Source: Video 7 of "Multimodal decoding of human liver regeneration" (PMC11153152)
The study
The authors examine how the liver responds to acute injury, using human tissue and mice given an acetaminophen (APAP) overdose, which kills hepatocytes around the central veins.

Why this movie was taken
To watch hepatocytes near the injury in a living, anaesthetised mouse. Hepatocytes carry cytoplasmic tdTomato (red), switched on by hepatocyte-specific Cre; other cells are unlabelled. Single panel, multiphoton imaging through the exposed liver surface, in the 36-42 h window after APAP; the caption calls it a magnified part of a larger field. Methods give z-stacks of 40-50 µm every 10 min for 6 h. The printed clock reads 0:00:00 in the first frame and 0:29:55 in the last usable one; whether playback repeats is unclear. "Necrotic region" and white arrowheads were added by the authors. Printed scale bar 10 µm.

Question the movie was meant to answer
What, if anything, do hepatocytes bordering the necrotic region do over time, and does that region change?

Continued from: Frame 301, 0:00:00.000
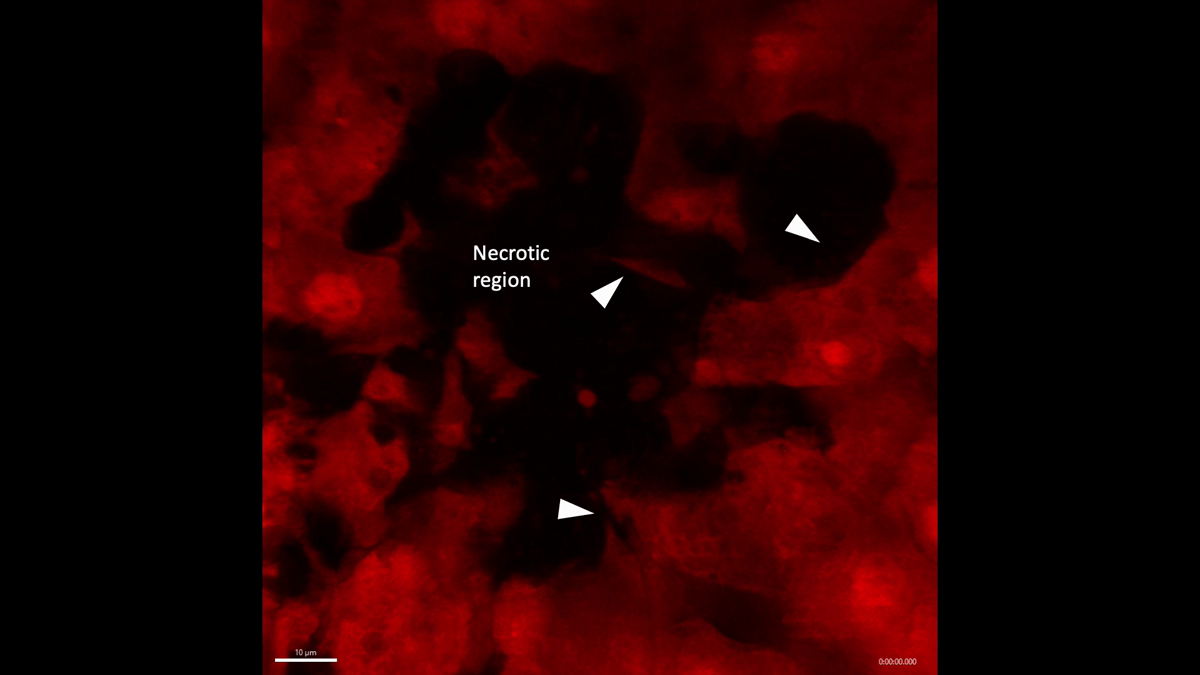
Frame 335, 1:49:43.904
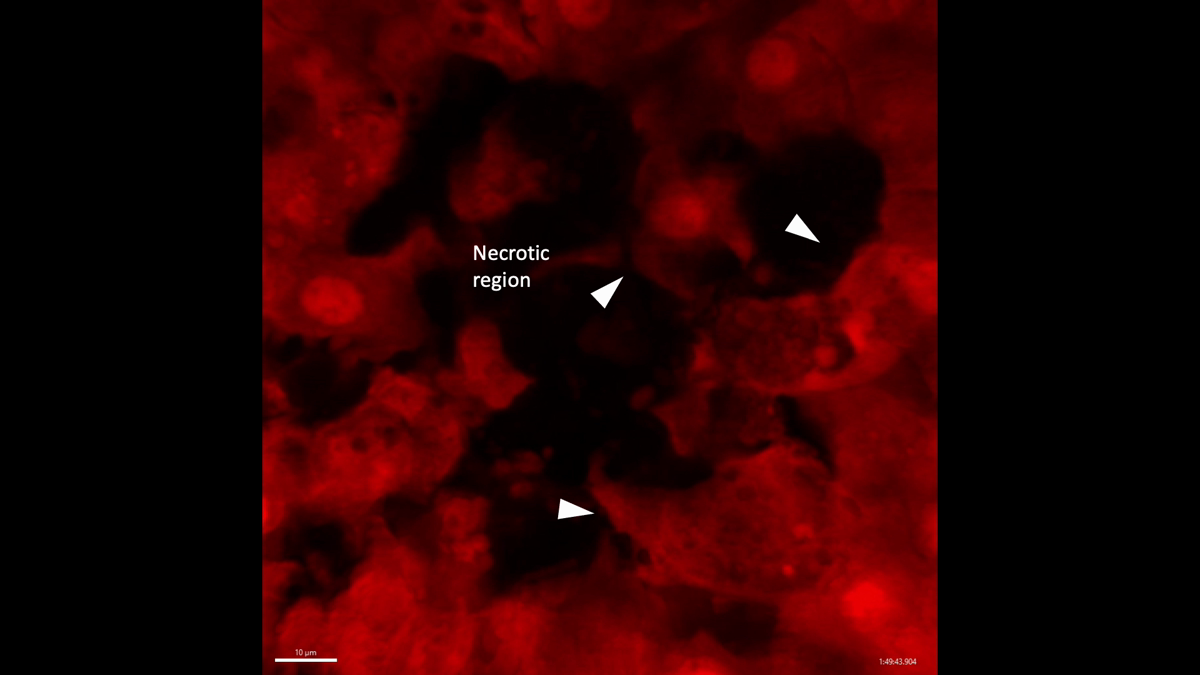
The border hepatocytes go different ways in this replay, with no new biological time. The lobed hepatocyte beside the lowest pocket withdraws its dim, lesion-facing corner within 10 minutes and holds an angular edge, while a knobby, granular lobe stands out below it from 1:10 to 1:30. By 1:40 the lobe has drawn back about 2 µm, so this border both protrudes and retracts, and the cleft behind it, open since 0:10, persists. Nearby, the slender cell thickens from 1:10 and joins its neighbour, by spreading or by more of its body entering the plane.

Below the upper arrowhead, a coarsely granular hepatocyte profile holds, from the first time point, a bright round body about 4 µm wide, roughly half the width of neighbouring nuclei. By 1:50 a dark crescent lies beside that body, and smooth tdTomato-positive cytoplasm borders the profile. This may be an injured hepatocyte with a condensed nucleus, flanked by a healthier neighbour. The crescent and smooth border appear only after 1:30, as other nuclei sharpen, so replacement or engulfment cannot be inferred.

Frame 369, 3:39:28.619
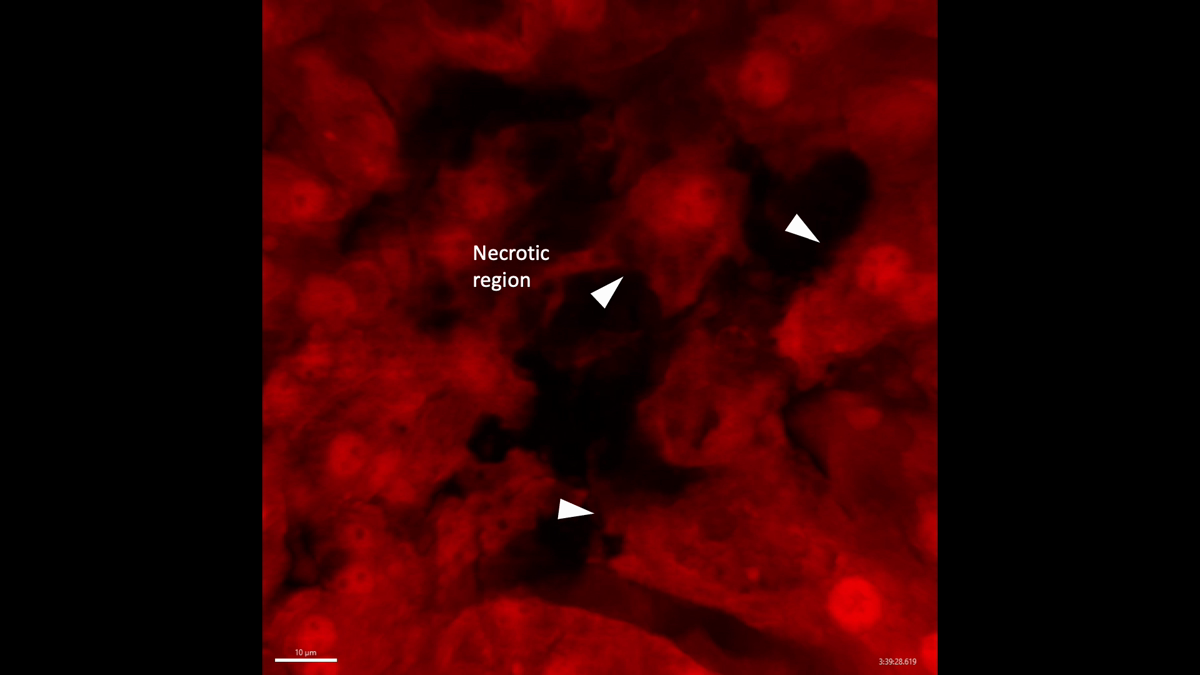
The border hepatocytes again fill some space and lose some, in replayed time. The hepatocyte at the middle arrowhead gives a good case for spreading: its nucleus stays in view while its angular body broadens into a wedge pointing toward the lesion core, mostly by 2:50. Actin-driven protrusion along a new foothold could do this, though a changing section through the same cell remains possible.

Below the upper arrowhead, the smooth cytoplasm beside the granular profile breaks into ragged strands from about 2:00. The profile itself keeps a rounded outline, about 16 µm wide, through 2:30, then dims and narrows until little but a faint ring of about 6 µm remains by 3:39. Meanwhile the hepatocyte at the arrowhead reaches farther into this space. In a companion movie from 24 h after the overdose (Supplementary Video 5), hepatocytes fade cell by cell until they go dark, so a dying cell shrinking beside an advancing neighbour fits. Loss of focus is not excluded, and replacement is not directly shown.

Near the lowest arrowhead, the wispy patch thickens gradually and contains small dark holes, perhaps vacuoles or lipid. The channel below the pocket, clear by 2:50, may be a sinusoid, so not every unlabelled space need be dead tissue.

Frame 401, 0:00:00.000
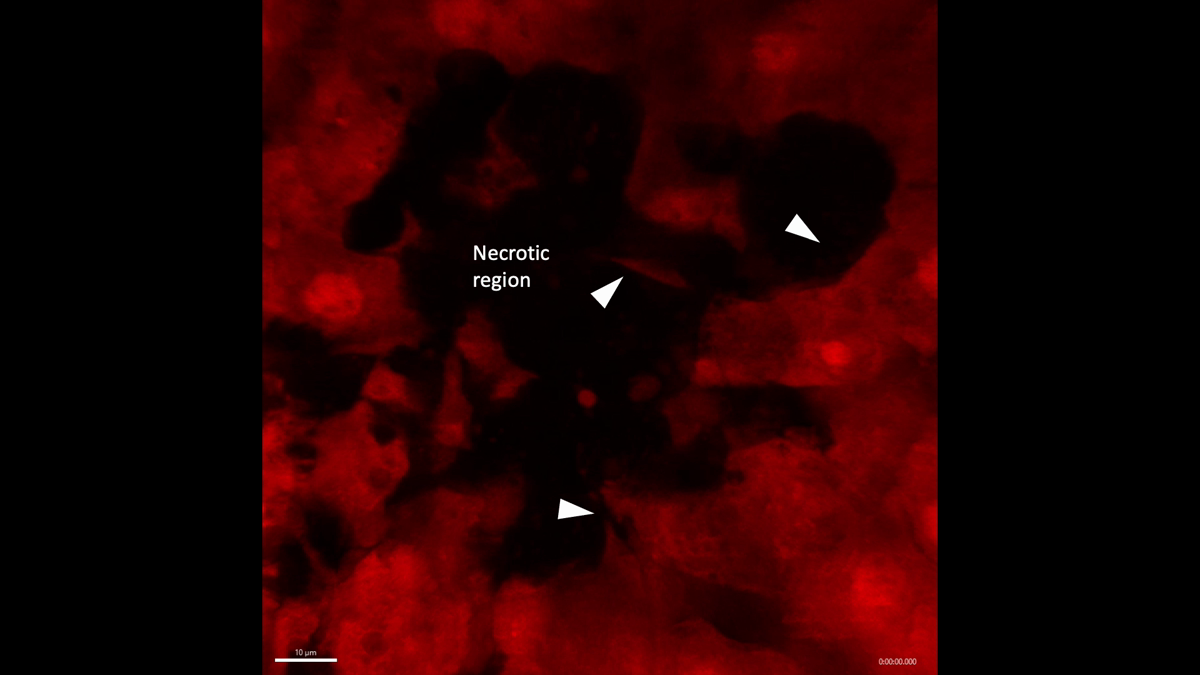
The border is largely quiet in this last replayed stretch, with remodelling confined to single cells. Among the hepatocytes opposite the upper arrowhead, two closely paired nuclei with no seam between them come into view by 4:19 and keep their spacing through 5:09. They are probably the two nuclei of a binucleate hepatocyte, which is common in adult mouse liver, and nothing suggests they arose by division here.

Beside the lesion core, a rounded tdTomato-positive profile about 15 µm wide holds irregular dark cavities throughout. It could be a vacuolated, injured hepatocyte or one cut obliquely, but it neither collapses nor advances. By 4:19, curved tdTomato-positive rims frame the pocket at the middle arrowhead. I earlier described strands there; some may be the walls of a cup-like cell edge or remnant. The hepatocyte at the upper arrowhead goes from a knobby tip at 4:49 to a blunter, smoother one at 5:09, so its edge is still active without net advance. The final return to zero is replay.

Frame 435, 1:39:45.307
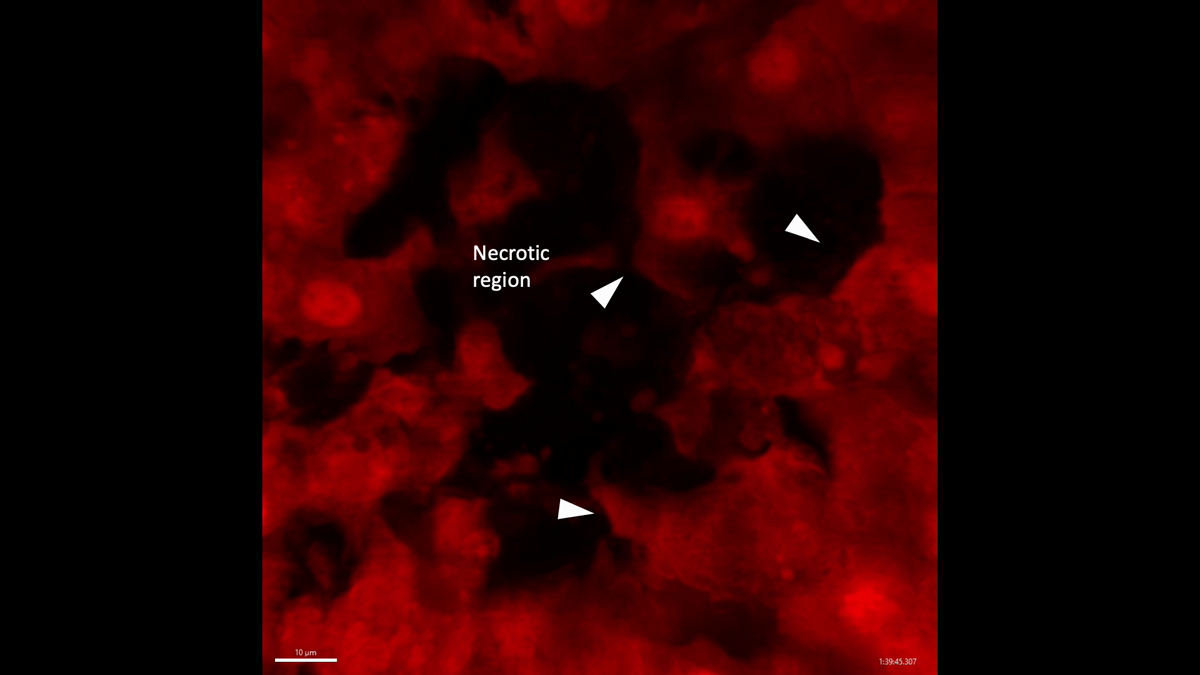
Still replayed time, but dead or dying material shares the border with surviving hepatocytes. The granular hepatocyte below the upper arrowhead already contains its bright 4-5 µm body at the first time point. That body stays in place, then dims by 1:40. A shrunken, condensed nucleus in an injured cell would fit.

In the lesion core, one of two tdTomato-positive bodies becomes two-lobed around 0:40 and is faint by 1:00, while its neighbour remains. Breakup of a cell fragment or clearance by a phagocyte is possible, but no cell is seen taking it up and it may simply leave focus.

On the opposite border, a round 3-4 µm dark space lies at a hepatocyte's edge until 0:50. As the slender cell's gap fills, cytoplasm surrounds it, and by 1:20 it has a companion. These could be vacuoles, lipid or trapped intercellular spaces. Hepatocytes joining up, or deeper cytoplasm entering the plane, could enclose them.

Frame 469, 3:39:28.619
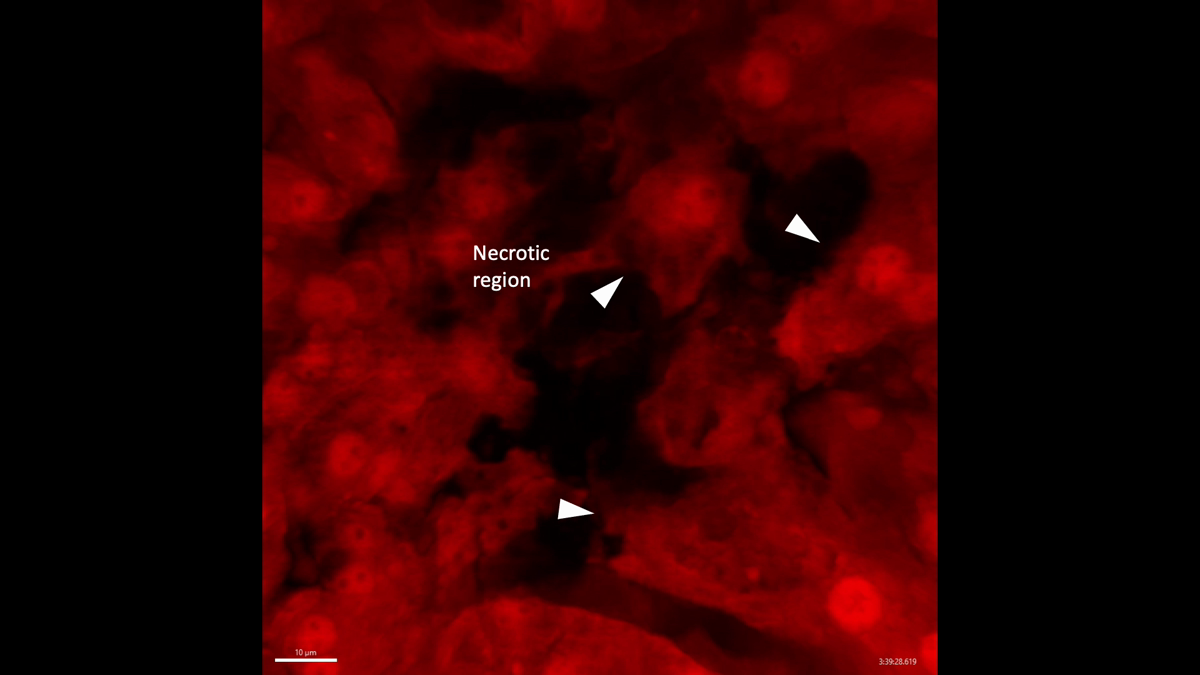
This pass is still replay. The pocket at the lowest arrowhead narrows mainly from one side. The large granular hepatocyte on the arrowhead's pointed side holds its margin, and a small notch there persists from 1:40 to 3:40. On the other side, a ragged, tdTomato-positive patch extends and thickens beside a narrow hepatocyte. This patch may be a spreading hepatocyte edge finding a foothold in debris or matrix, or another cell's body entering the plane. A round, nucleus-sized body in the narrow hepatocyte is distinct from 2:10 to 2:30 and faint by 2:50, so focus probably contributes. A dark seam separates this cell from the patch by 3:10, is continuous at 3:30 and remains, though fainter, at 3:40. The two neighbours now meet along a defined boundary, but whether it is sealed cannot be seen.

Several nuclei near the lesion, including the brightest, remain round with dark nucleoli at 3:40. Nucleoli normally disassemble in mitosis, so these hepatocytes look interphase; this does not exclude DNA replication, but visible division does not explain the filling.

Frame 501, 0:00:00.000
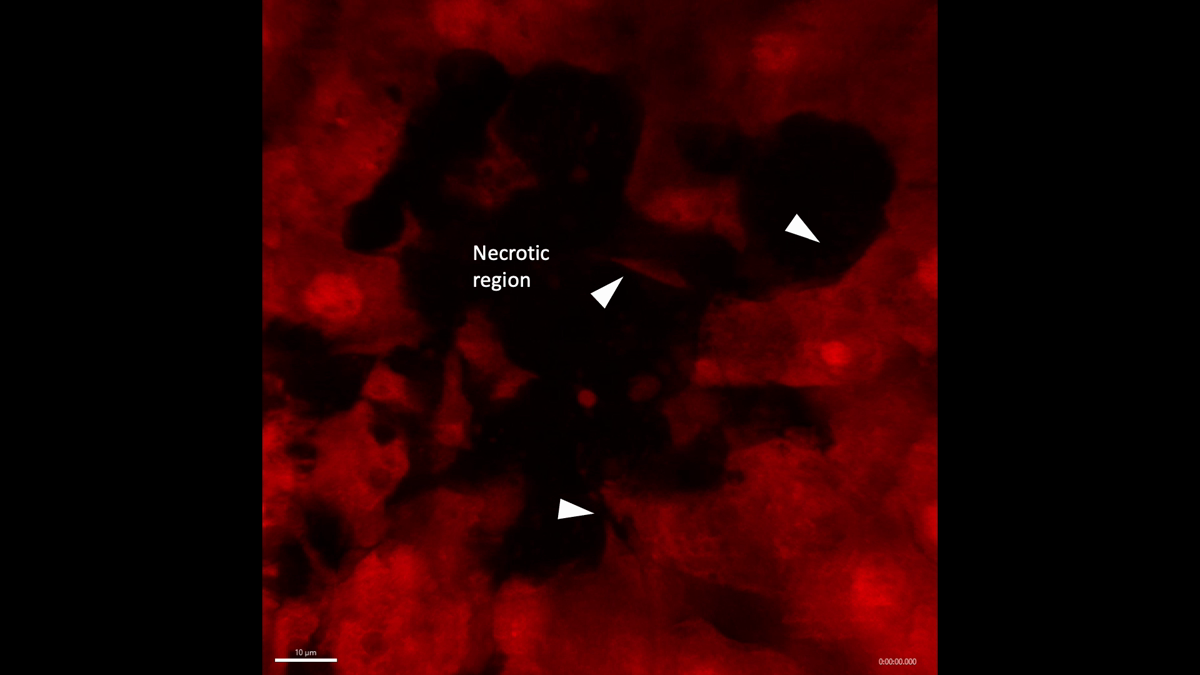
Still replay, but the hepatocytes opposite the upper arrowhead now show a border that holds its position. Between 3:49 and 4:19, nuclei and seams sharpen inside these cells, yet their margin on the lesion core stays in almost the same place from 3:39 to 5:09. A shift in plane would explain the new interior detail, and the steady margin argues against advance there.

Behind that margin, a blurred dark space between two hepatocytes, 2-3 µm across until about 4:09, becomes by 4:19 a sharp band roughly 1.5 µm wide that keeps its path through 5:09. Neighbours drawing together around a bile canaliculus could do this, and so could refocusing on a gap that was always narrow. A canaliculus is sealed by tight junctions, whereas an intercellular gap could open into the lesion; without a canalicular or junction marker, the two cannot be told apart. The jump to zero is the replay restarting.

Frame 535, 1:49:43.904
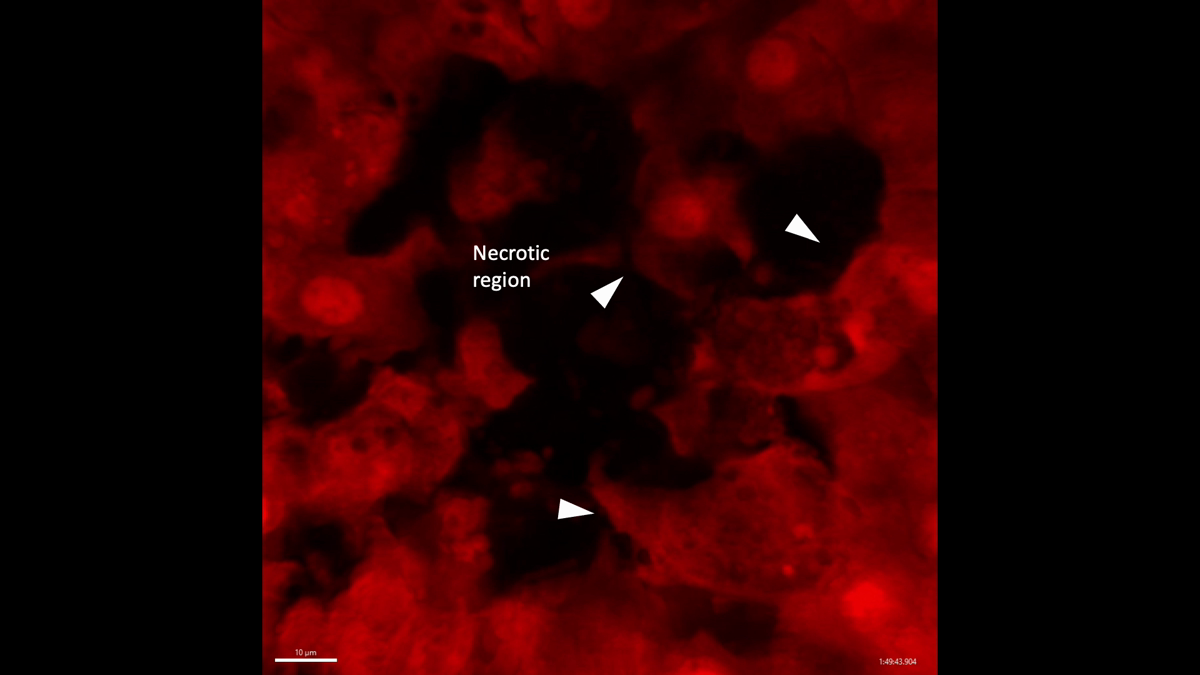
This is replay again, with no new biological time. Beside the lowest pocket, the border hepatocytes keep their boundary while tdTomato-positive material gathers around it. The narrow cleft between the large hepatocyte and the lobed one is already there by 0:10 and stays in nearly the same place, with its inner end shortening to a rounded pocket by 1:50. It is a persisting gap between neighbours.

The lobe has two parts. The angular corner holds from 0:50, while a brighter, granular body appears just below it by 1:10 and stands about 3 µm beyond the corner at 1:30. It then draws back about 2 µm by 1:40, more than the tissue itself shifts. It may be a separate cell's edge, a bleb or a local protrusion; blebs usually come and go within minutes, too fast for 10-minute sampling to follow. Small bodies, 2-4 µm, collect in the lesion alongside by 1:50, possibly shed fragments, though none is seen detaching and nuclei elsewhere sharpen too.

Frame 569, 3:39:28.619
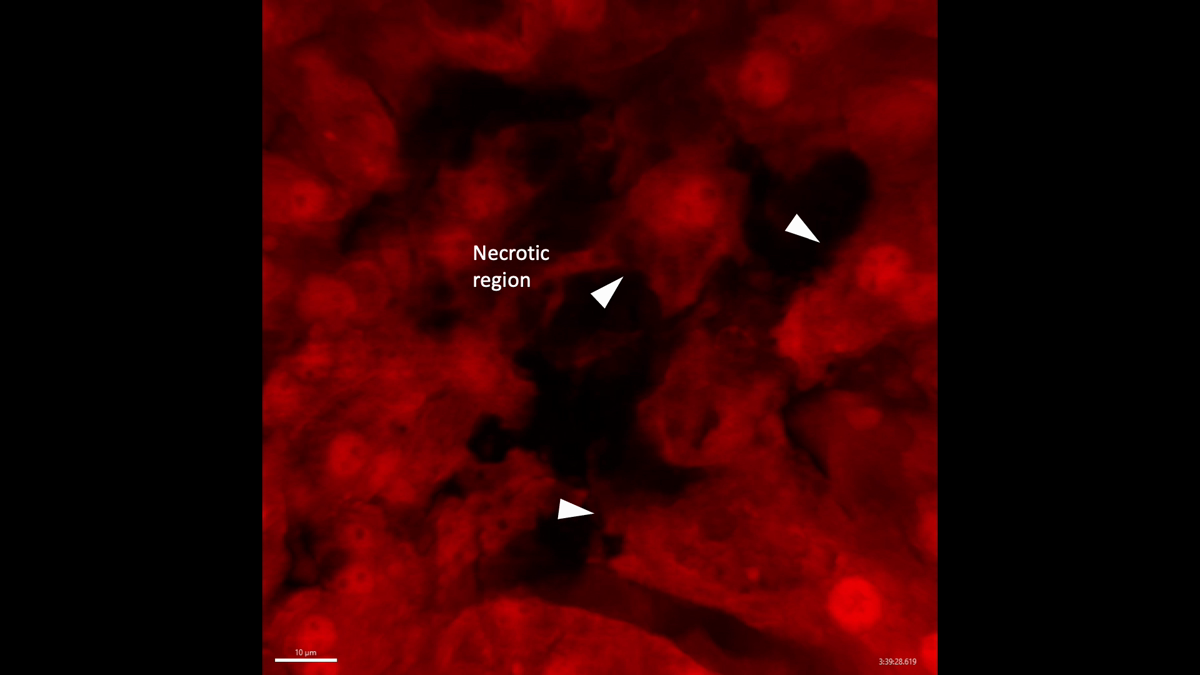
The hepatocytes opposite the upper arrowhead look increasingly like joined epithelium, still in replayed time. The two 2-3 µm dark spaces at 1:50 become one slanted slit by 2:10, and only a faint mark remains by 3:40. I earlier suggested vacuoles or lipid as well as trapped intercellular space; the slit shape favours a cleft or canaliculus between neighbours, closing up or crossed at another level. The larger gap behind these cells fills without a visible advancing front by 2:50, as several nuclei emerge, so deeper cell bodies probably contribute.

The lesion's edges also differ in kind. Below the pocket at the lowest arrowhead, a large hepatocyte shows a smooth, curved border from 2:10, and it persists to 3:40 along an unlabelled channel roughly 6-7 µm wide. A sinusoid would fit that width, with unlabelled endothelium probably shaping the smooth face. The ragged patch beside the pocket lacks such a border, as expected for cells meeting debris or bare matrix.

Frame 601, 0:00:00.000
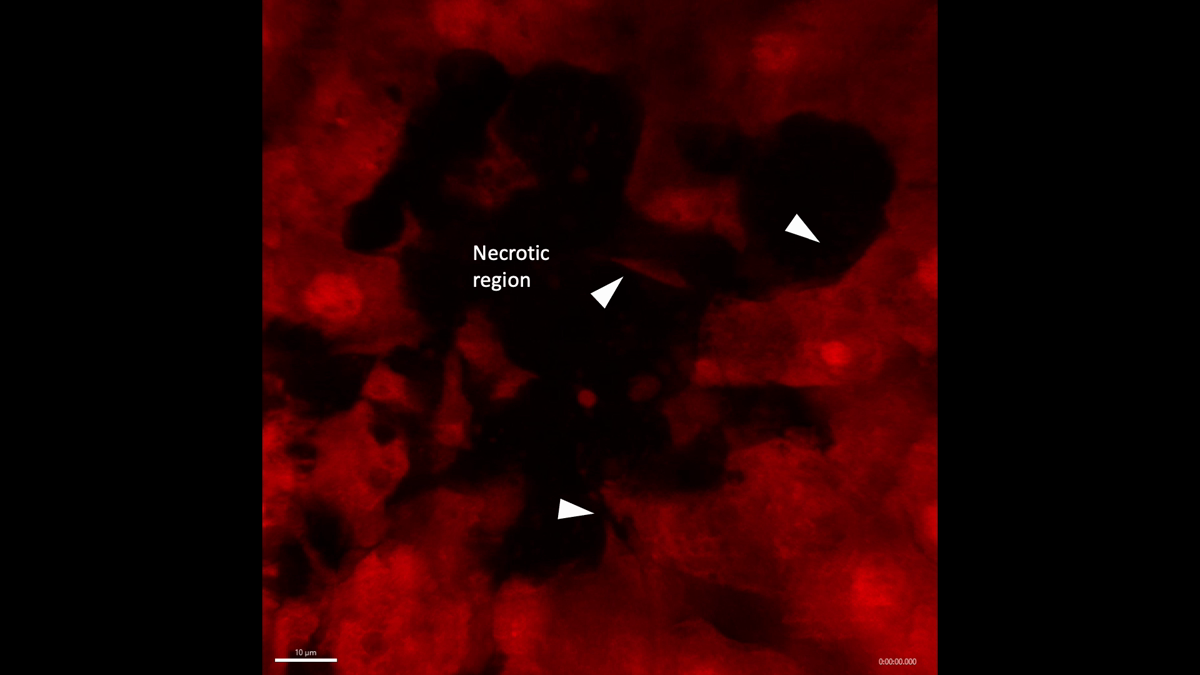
The seam between hepatocytes opposite the upper arrowhead now looks more like a sealed canaliculus than a gap opening into the lesion, though this is still replay. From 4:19 its wide stretch, roughly 1.5 µm, stops short of the margin, and only a thin line continues toward the lesion pocket. Tight neighbours around a bile-filled lumen could give this profile, but without a junction marker that is a guess.

At the upper arrowhead, knobs on the hepatocyte's lower margin narrow by 4:39 to a thin, curved process about 4 µm long, which stays attached at nearly the same place through 5:09. A round body about 3 µm wide lies beside it from 4:59. A lasting process fits a retraction fibre or filopodium left as the margin shifts, while the round body could be a bleb, debris or part of a phagocyte. Farther along the cleft, small tdTomato-positive bodies rearrange between 4:49 and 5:09, including one about 4-5 µm long; none can be traced to a source. The return to zero is replay restarting.

